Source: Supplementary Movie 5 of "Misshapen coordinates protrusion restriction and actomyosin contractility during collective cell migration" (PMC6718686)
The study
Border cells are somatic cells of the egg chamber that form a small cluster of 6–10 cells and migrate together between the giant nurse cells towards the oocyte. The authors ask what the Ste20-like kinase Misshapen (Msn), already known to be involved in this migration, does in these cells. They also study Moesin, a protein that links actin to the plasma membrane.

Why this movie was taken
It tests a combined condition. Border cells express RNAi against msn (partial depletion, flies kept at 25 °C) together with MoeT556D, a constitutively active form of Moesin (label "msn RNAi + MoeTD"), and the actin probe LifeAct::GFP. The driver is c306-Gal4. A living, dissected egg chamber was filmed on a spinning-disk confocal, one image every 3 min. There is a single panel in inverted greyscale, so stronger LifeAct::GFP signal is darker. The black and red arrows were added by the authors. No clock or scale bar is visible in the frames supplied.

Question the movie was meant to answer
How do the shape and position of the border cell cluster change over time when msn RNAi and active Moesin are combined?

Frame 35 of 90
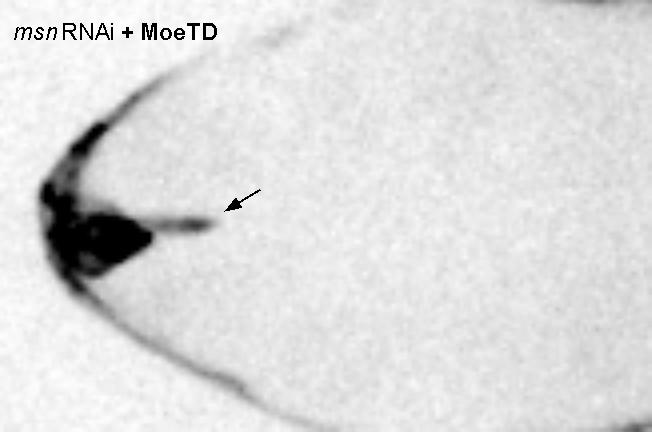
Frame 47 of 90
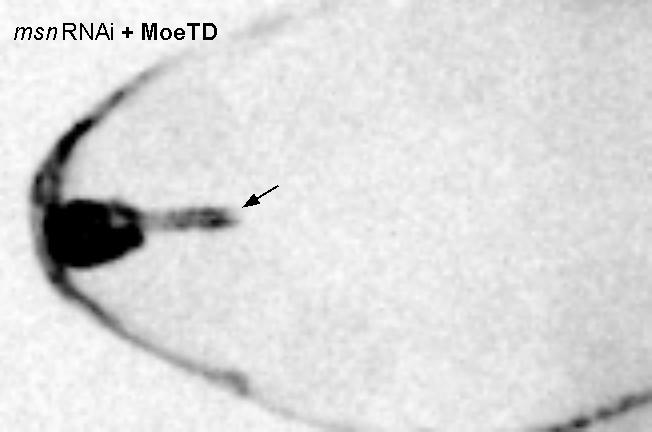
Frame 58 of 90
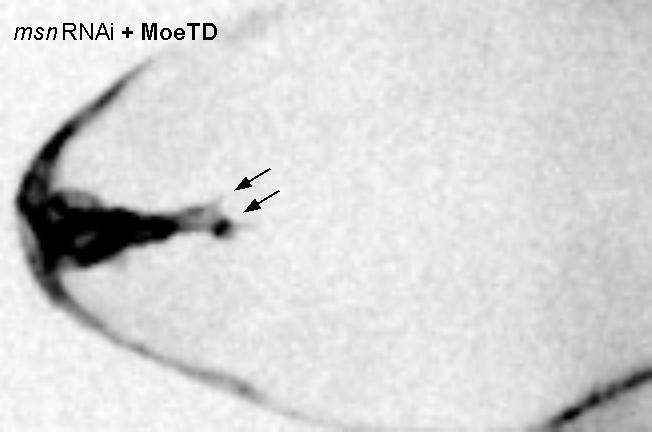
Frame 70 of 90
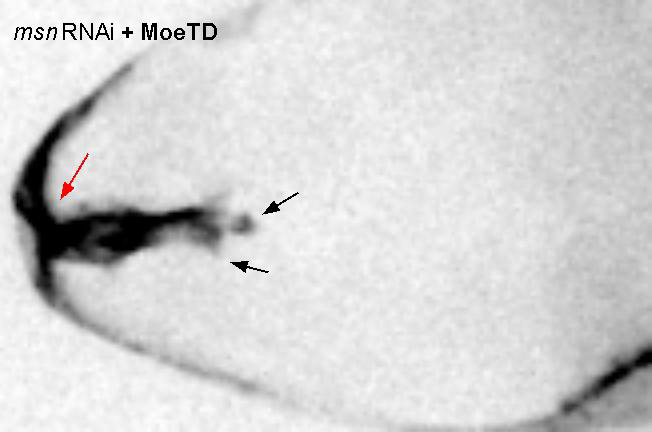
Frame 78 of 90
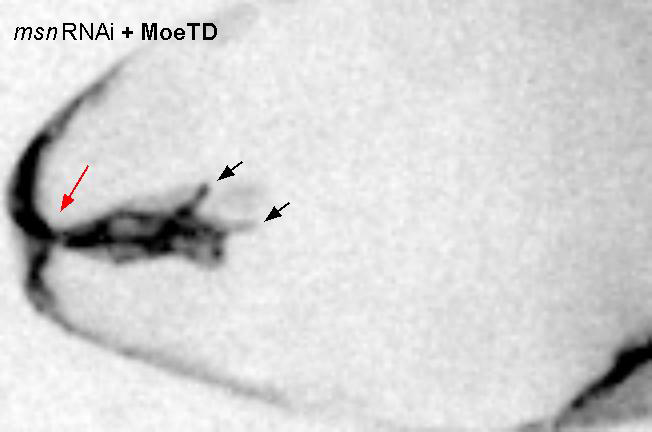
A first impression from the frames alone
Part of the cluster's elongation may come from the anterior epithelium receding while the front holds its place among the nurse cells. Seen: the anterior tip of the egg chamber moves outward through roughly the first 60 frames and then nearly stops. The kink in the lower follicle layer moves much less, at least until about frame 58, so this is not simple stage drift. From about frame 36 to 77 the protrusion tip shifts back and forth without large net progress in the image, while the rear is carried away with the epithelium. Inference: by eye, perhaps half of the reach gained between frames 47 and 70 is recession of the epithelium. The egg chamber may be elongating and stretching a cluster held at both ends. The notes measured reach only from the anterior tip and read it as active filling of the protrusion. If chamber growth supplies part of the load on the tether, rear thinning is not a pure readout of border cell traction.

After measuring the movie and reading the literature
Receding egg-chamber tip inflates apparent cluster stretching
The front end of this fly egg chamber moves away while the stuck cell cluster lengthens, but only three of six neighbouring nurse cell nuclei move along with it, so the movie cannot settle how much of the lengthening is tissue stretching, specimen shift or the cluster's own advance.

An attached border cell cluster can look longer because its front advances, because the epithelium behind it retreats, or because the specimen moves. The first reader proposed retreat, with the front holding its place among the nurse cells.

The raw motion is real in this one chamber. The anterior tip moves from x = 80 to about 13 px by frame 61 and then nearly stops. Between about frames 47 and 70 reach grows by 38 px, 18 of them by tip motion, so 'half' is right in image coordinates. The front also advances in the image, so it is not stationary.

Whether the epithelium recedes through tissue is less clear. The kink used to exclude drift is a thickness step that changes shape and vanishes. Averaging reveals unlabelled nurse cell nuclei, and two tests on them disagree. Texture ahead of the cluster moves -25.6 ± 2.4 px while the tip moves -29, which favours bulk motion. Single nuclei give 3 of 6 moving more than half as far as the tip, with a mean of 61% and a spread from +11 to -42 px. The two nuclei flanking the cluster body lag the tip; three nuclei ahead keep pace. A rigid shift is therefore excluded, and so is a front that simply holds its place among all nurse cells. Depending on the reference, true recession supplies none, about 18% or about 57% of the reach gain.

Other movies strengthen part of the reader's case. The tip moves outward in 3 of 3 other chambers measured, and in a control it outruns 4 of 4 nuclei. Some anterior lengthening thus seems ordinary in these cultured chambers. But that control cluster has already detached, so the motion needs neither this genotype nor a tether. The control outline lengthens only transiently, 352 to 365 and back to 353 px.

Roll, focus change and forward displacement of nurse cells cannot be told apart in one plane. Any force on the tether, and any effect on rear thinning, is untested.

The paper plots protrusion number, length, curvature and cluster motion for this genotype, and I found no nurse cell reference frame or drift correction in its Methods. A later study corrects egg chamber drift when needed. What remains is a caution: in this movie, reach and rear thinning need a local nurse cell reference before they are read as traction.

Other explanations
1) True anterior lengthening that passively lengthens a cluster held at both ends (the first reader). For: 2 of 2 flanking nuclei lag the tip; in Movie 2 control the tip outruns 4 of 4 nuclei; the Movie 2 msn RNAi and Movie 6 tips also outrun their nurse fields; the control outline in Movie 1 goes 352, 365, 353 px at frames 3, 60, 100. Against: 3 of 6 nuclei keep pace; the front advances in the image; a control with a detached cluster does the same, so a tether is not needed. As a contributor about 65%; as the main source of the reach gain about 20%.
2) Roll or focus change. For: upper and lower regions differ by 16 px, the kink disappears, nuclei change shape. Against: texture correlations remain 0.6-0.8. Substantial part: about 35%, undecidable in one plane.
3) Rigid translation alone. Against: nuclei range from +11 to -42 px. Under 5%.
4) Nurse cells ahead pushed anteriorly by the growing oocyte or moving follicle layer. For: posterior nuclei move most. Against: not measurable here, oocyte mostly out of view. About 20%.
5) Cluster pulling on the epithelium. Against: the tip moves away from the cluster. Under 5%.

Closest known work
Nearest: PMC10335704 (opened, passages). Border cell speed depends on follicle basement membrane stiffness; egg chamber drift was corrected with StackReg when needed. Same: chamber drift as a confound, chamber mechanics affecting migration. Different: no undetached cluster lengthened by recession of the epithelium.
PMC3291507 (opened, passages): Msn is needed for egg chamber elongation in follicle cells. Different: earlier stages, no border cell load.
PMC13128136 (opened, passages): describes nurse cells as large and immobile; here some nuclei move in the image.
PMC9519887 (abstract opening only): live imaging of delamination-defective border cells.
Left as new: only the measurement that reach in this movie depends strongly on which nurse cells serve as reference. The load on the tether stays untested.

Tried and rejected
My first conclusion, that most nurse cells move with the tip and that the finding is mainly drift, rested on overlapping texture regions; single-nucleus tracking gave 3 of 6, so it was narrowed and its probability lowered from 75% to 55%. The lack of a left/right stretch gradient in the texture (-27 and -31) covers only tissue ahead of the cluster and does not apply to the flanking nuclei. Disc-filter tracks were unstable at mask edges; flanking nuclei boxes in a check also touch the moving epithelium. Chained texture steps gave -21 px over frames 35-67, against -25.6. Stepwise single-run tracks gave UL -18, LL +9, LM -12, UM -44, 2 of 4 over half. No scale bar in this movie, so values stay in pixels; the posterior end is out of view.

